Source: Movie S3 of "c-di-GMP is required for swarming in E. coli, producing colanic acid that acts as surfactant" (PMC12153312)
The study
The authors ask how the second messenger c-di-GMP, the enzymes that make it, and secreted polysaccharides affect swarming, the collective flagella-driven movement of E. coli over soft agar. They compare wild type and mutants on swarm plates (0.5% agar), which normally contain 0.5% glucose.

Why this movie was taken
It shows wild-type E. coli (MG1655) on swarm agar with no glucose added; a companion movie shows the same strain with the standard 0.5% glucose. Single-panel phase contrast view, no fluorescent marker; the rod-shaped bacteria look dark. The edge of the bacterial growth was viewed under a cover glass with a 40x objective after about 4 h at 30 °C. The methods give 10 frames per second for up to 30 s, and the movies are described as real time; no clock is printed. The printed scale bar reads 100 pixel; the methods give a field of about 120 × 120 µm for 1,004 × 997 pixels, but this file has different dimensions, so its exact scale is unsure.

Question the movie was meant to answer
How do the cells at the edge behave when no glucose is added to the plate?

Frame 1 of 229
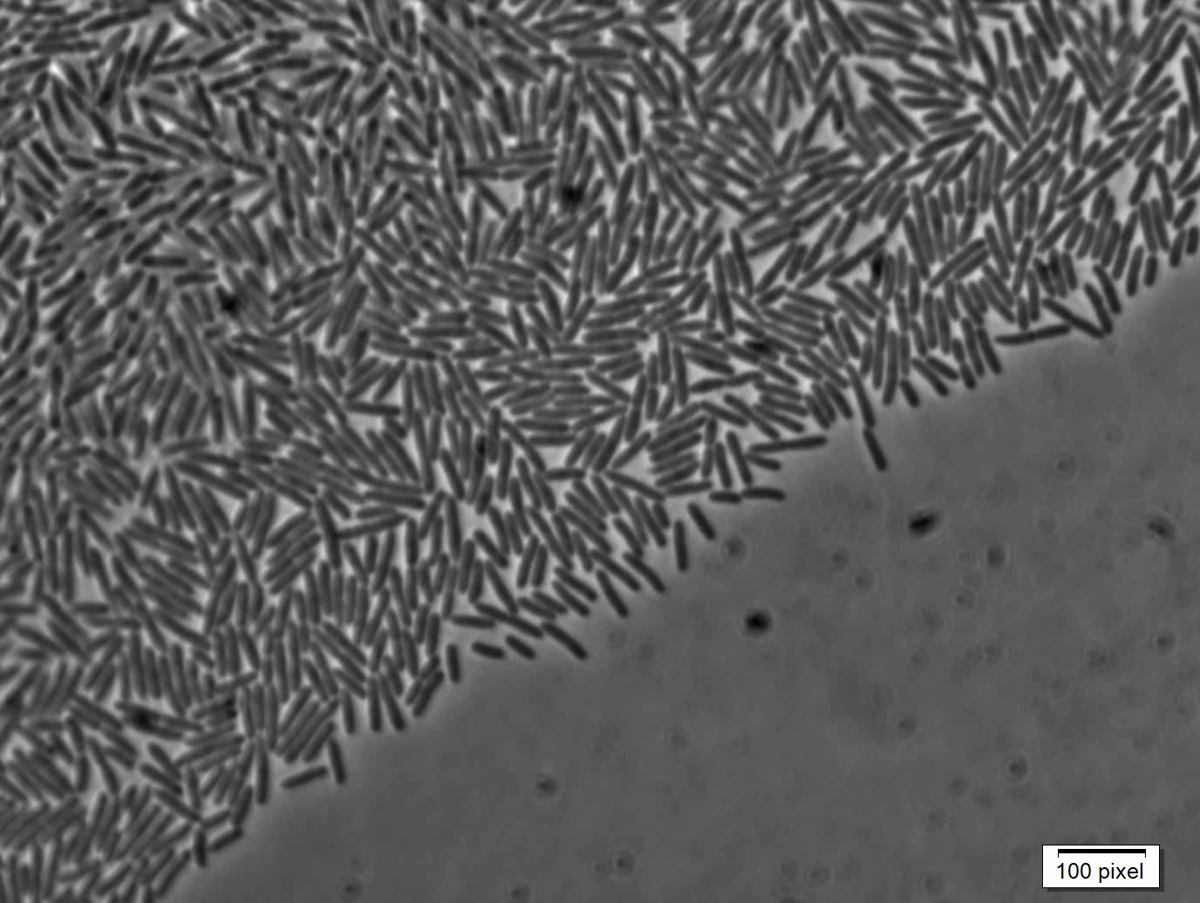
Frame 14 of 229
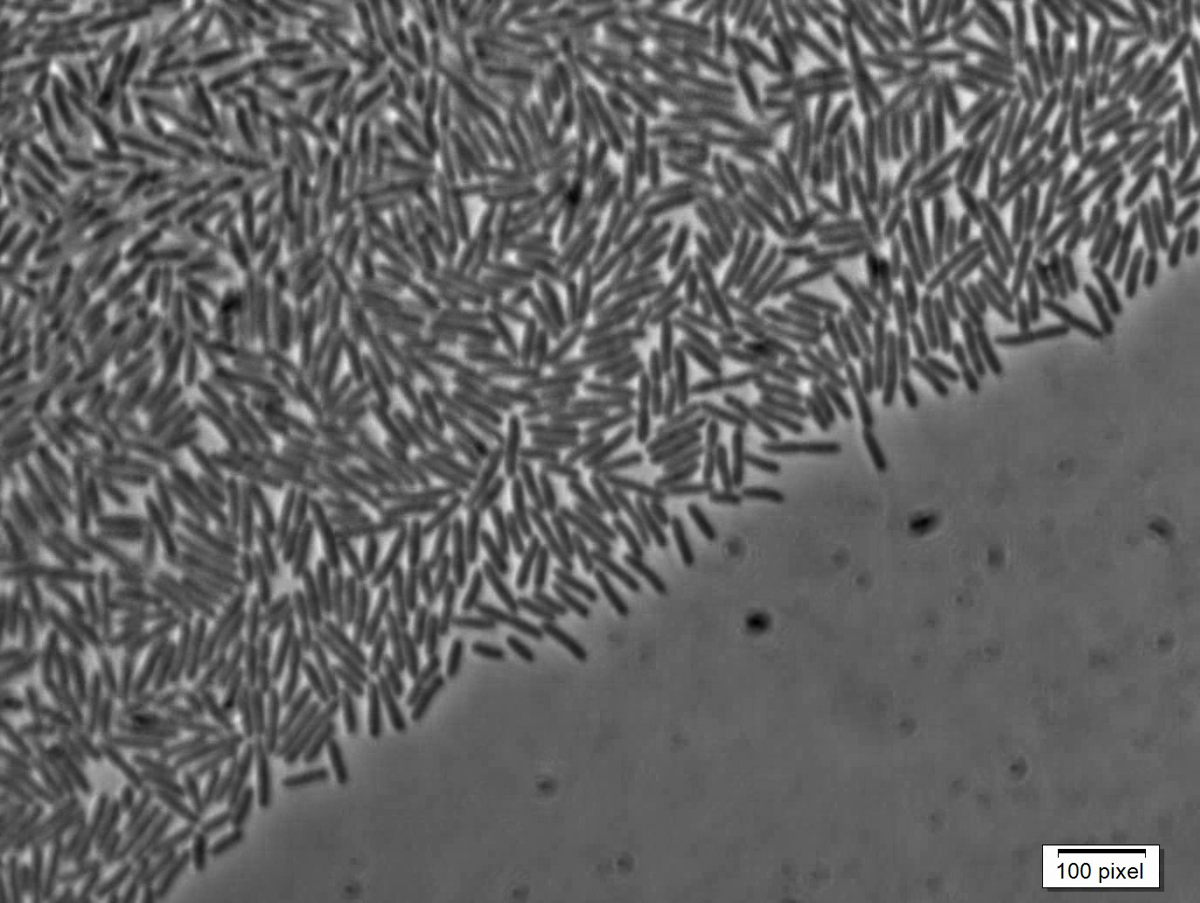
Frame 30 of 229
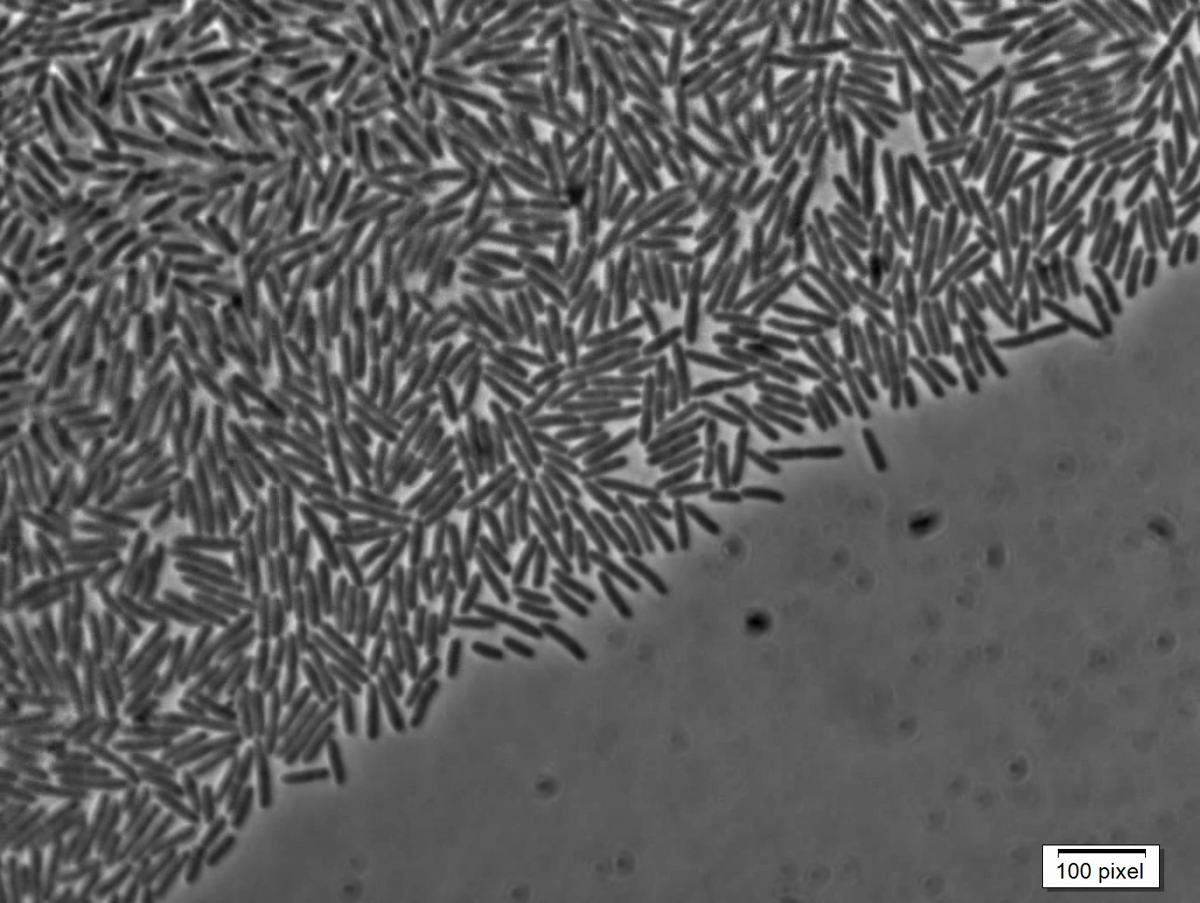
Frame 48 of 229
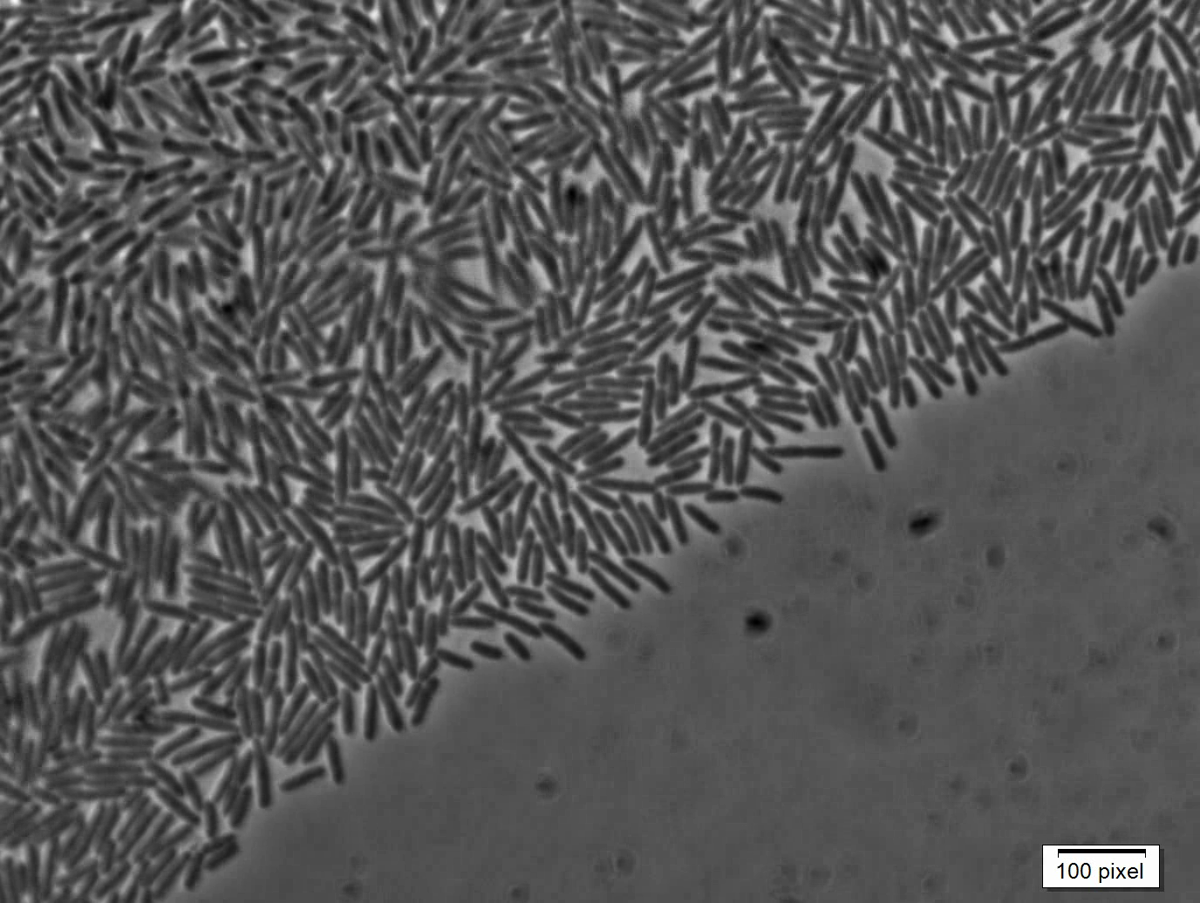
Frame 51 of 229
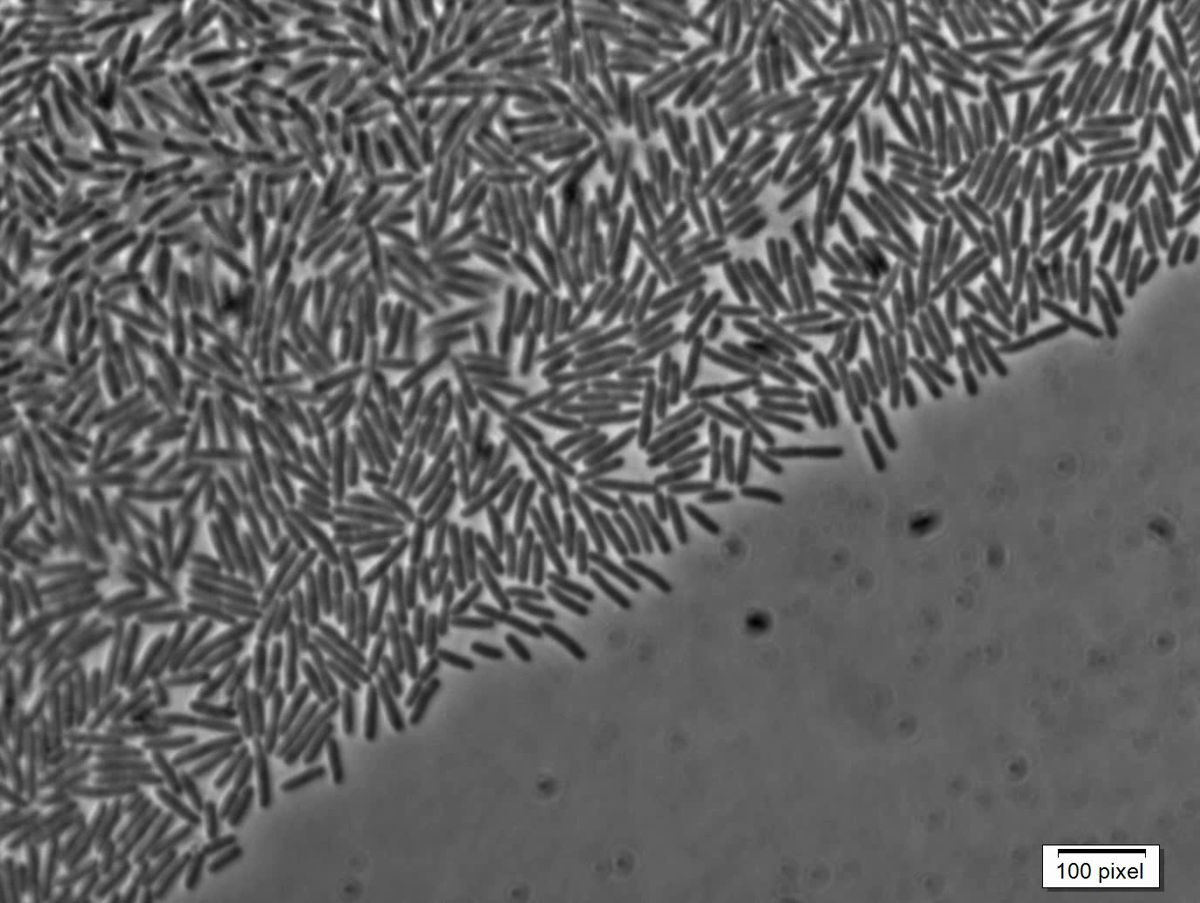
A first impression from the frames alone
A rod stack behind the front persists throughout, slowly turns and seems to gain members while interior rafts dissolve. Frames show a compact side-by-side stack at nearly the same site from start to end. It goes from clearly slanted to nearly crosswise, and looks longer late (frames 192-229) than early. Interior rafts of similar shape last about 0.5-2 s. The stack turns while keeping its order, so it is neither glued down nor freely mixed. Inference: the margin may contain slowly rotating solid-like grains that exchange or recruit rods at their flanks, so arriving cells are captured into order rather than simply stopped. The cause could be thin fluid, packing or secreted polysaccharide. Whether the same cells remain is not certain.

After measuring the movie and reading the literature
A slowly tilting stack in the stalled rim
In the nearly stalled rim of an E. coli colony on swarm agar without added glucose, four tracked side-by-side cells stay together for the whole movie and tilt together by about 17 degrees, mostly late on, and one short cell slips in at their side, but long-lived groups are common in this rim and in the paper's other movies.

What was not established comes first: the cause of the turn, and whether insertion happens in any other stack.

At the front of wild-type E. coli on swarm agar without added glucose, rods lie side by side a few cells behind the edge. The first reader thought this pile persists, turns and grows. It does. Four of four core rods keep their order and spacing through all 229 frames; flank rods T and E also appear to stay. These are the same cells, not a shape that re-forms.

The turn is not steady. The two longest-tilted rods hold about 25-35 degrees until roughly frame 160, then tilt to 11 by frames 191-200 and 8 at the end, when all four are almost parallel. Before this, T swung away about its right end, a short rod entered the wedge and T closed over it, in frames 145-159. A neighbour had moved under the lower end at about frame 54. Six rods became about eight. They also slid along each other, so they are not rigidly bonded.

Is the pile special? Little. Within 80 px of the edge the median patch lasts the whole movie; at 180-500 px it is lost within six frames, as the reader said of interior rafts. In the far corner, however, 6 of 76 patches last throughout, which partly meets the reader's own refutation. At a strict cut-off 41 of 76 rim patches last and 11 of those turn at least 15 degrees. The same holds for 59 of 62 in S1 and 37 of 73 in the dgcO mutant, S2. S4, meant as the glucose companion, is pixel-identical to S1, so glucose cannot be judged.

Was the block pushed by cells behind it? In this stack turning follows flank motion one bin earlier (rho 0.72), a lag chosen afterwards. Across rim patches the link is absent here (0.12) and in S2 (-0.22) and weak in S1 (0.37). The push remains a guess.

The dark specks belong to the optics and pin nothing. Colanic-acid glue is unlikely given sliding and the mutant, but fluid depth, flagella and other polymers are unseen.

The passages and figures I saw report only that cells were similarly motile with and without glucose. Stalled E. coli edge cells, jamming with pivoting, and trapping with exchange are in print. What is left is a stack followed cell by cell, and one insertion. Counting insertions across many rim stacks would decide whether it matters.

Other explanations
1. Rotating solid-like grains that capture arriving cells into order (first reader), as a distinct state: 0.12. For: order kept while turning, one insertion, more parallel at the end. Against: 1 stack, 1 clear insertion; similar turns in 11 of 41 lasting rim patches; some far-interior patches also last.

2. Glue from secreted polysaccharide as main cause: 0.05. For: sticky matrix traps cells in B. subtilis (PMC9200279). Against: rods slide along each other by up to about 15-20 px, T opens and closes, and 37 of 73 rim patches also last in the dgcO mutant, whose swarming defect the paper ascribes to lack of colanic acid. Adhesion was not measured and other polymers are not excluded.

3. Chance dispersal and re-formation: under 0.02; excluded for rods A-D by tracking.

4. Drift, repeated frames or pinning on debris: under 0.02.

5. Effect of absent glucose: not supported and not testable here. Long-lived rim patches occur in S1/S4 and S2, but S1 and S4 are one file, with one movie per condition.

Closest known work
Nearest opened: PMC11623706 (keyword passages). Immobile B. subtilis swarm cells where fluid is locally depleted; it also reports that Turner et al. found E. coli 'stalls' mostly at the colony edge. Same: stalled edge cells. Differs: isolated cells, no stack tracking. Left as new: a tracked stack within the stalled rim that keeps its members while tilting, and one flank insertion.

PMC7326100 (keyword passages): E. coli swarm cells jam about 20% of the time and can rotate about a pinned head before escaping; the swarm-air interface is stationary. Same: jamming and pivoting about one end, as T does. Differs: single-cell escapes.

PMC9200279 (keyword passages): stationary B. subtilis aggregates with slow exchange of cells with the swarm. Differs: species, far larger, between centre and edge, seeded by matrix producers.

PMC8112864 (keyword passages): moving rafts in diluted Enterobacter swarms. Differs: mobile.

PMC7963483 (abstract only): stress-induced swarm-to-biofilm transition in B. subtilis.

PMC2872219, tried as the Darnton et al. paper, was not available, so the standard account of E. coli edge cells was not read directly.

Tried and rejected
A tracker with free rod length lost T and later E; a fixed-length refit replaced it. A first persistence script failed for a missing library. A second used a colony mask with holes, so its 300-900 px class is unreliable; a check uses a fitted edge. The cut-off of 0.62 in a check lies below the 99% unrelated-patch level of every movie (0.65, 0.68, 0.71), so rim counts were repeated at those levels: they fell from 47 to 41 of 76 (main; the 47 also allowed survival to one step before the end), 61 to 59 of 62 (S1) and 47 to 37 of 73 (S2). The straight edge fit puts the stack about 118 px from the edge, too far because the rim is locally indented; by eye it is a few cells behind the front. Patches centred near the stack lasted only 108-228 frames, so patch life underestimates rod retention. A general link between inner motion and turning failed in 2 of 3 movies.

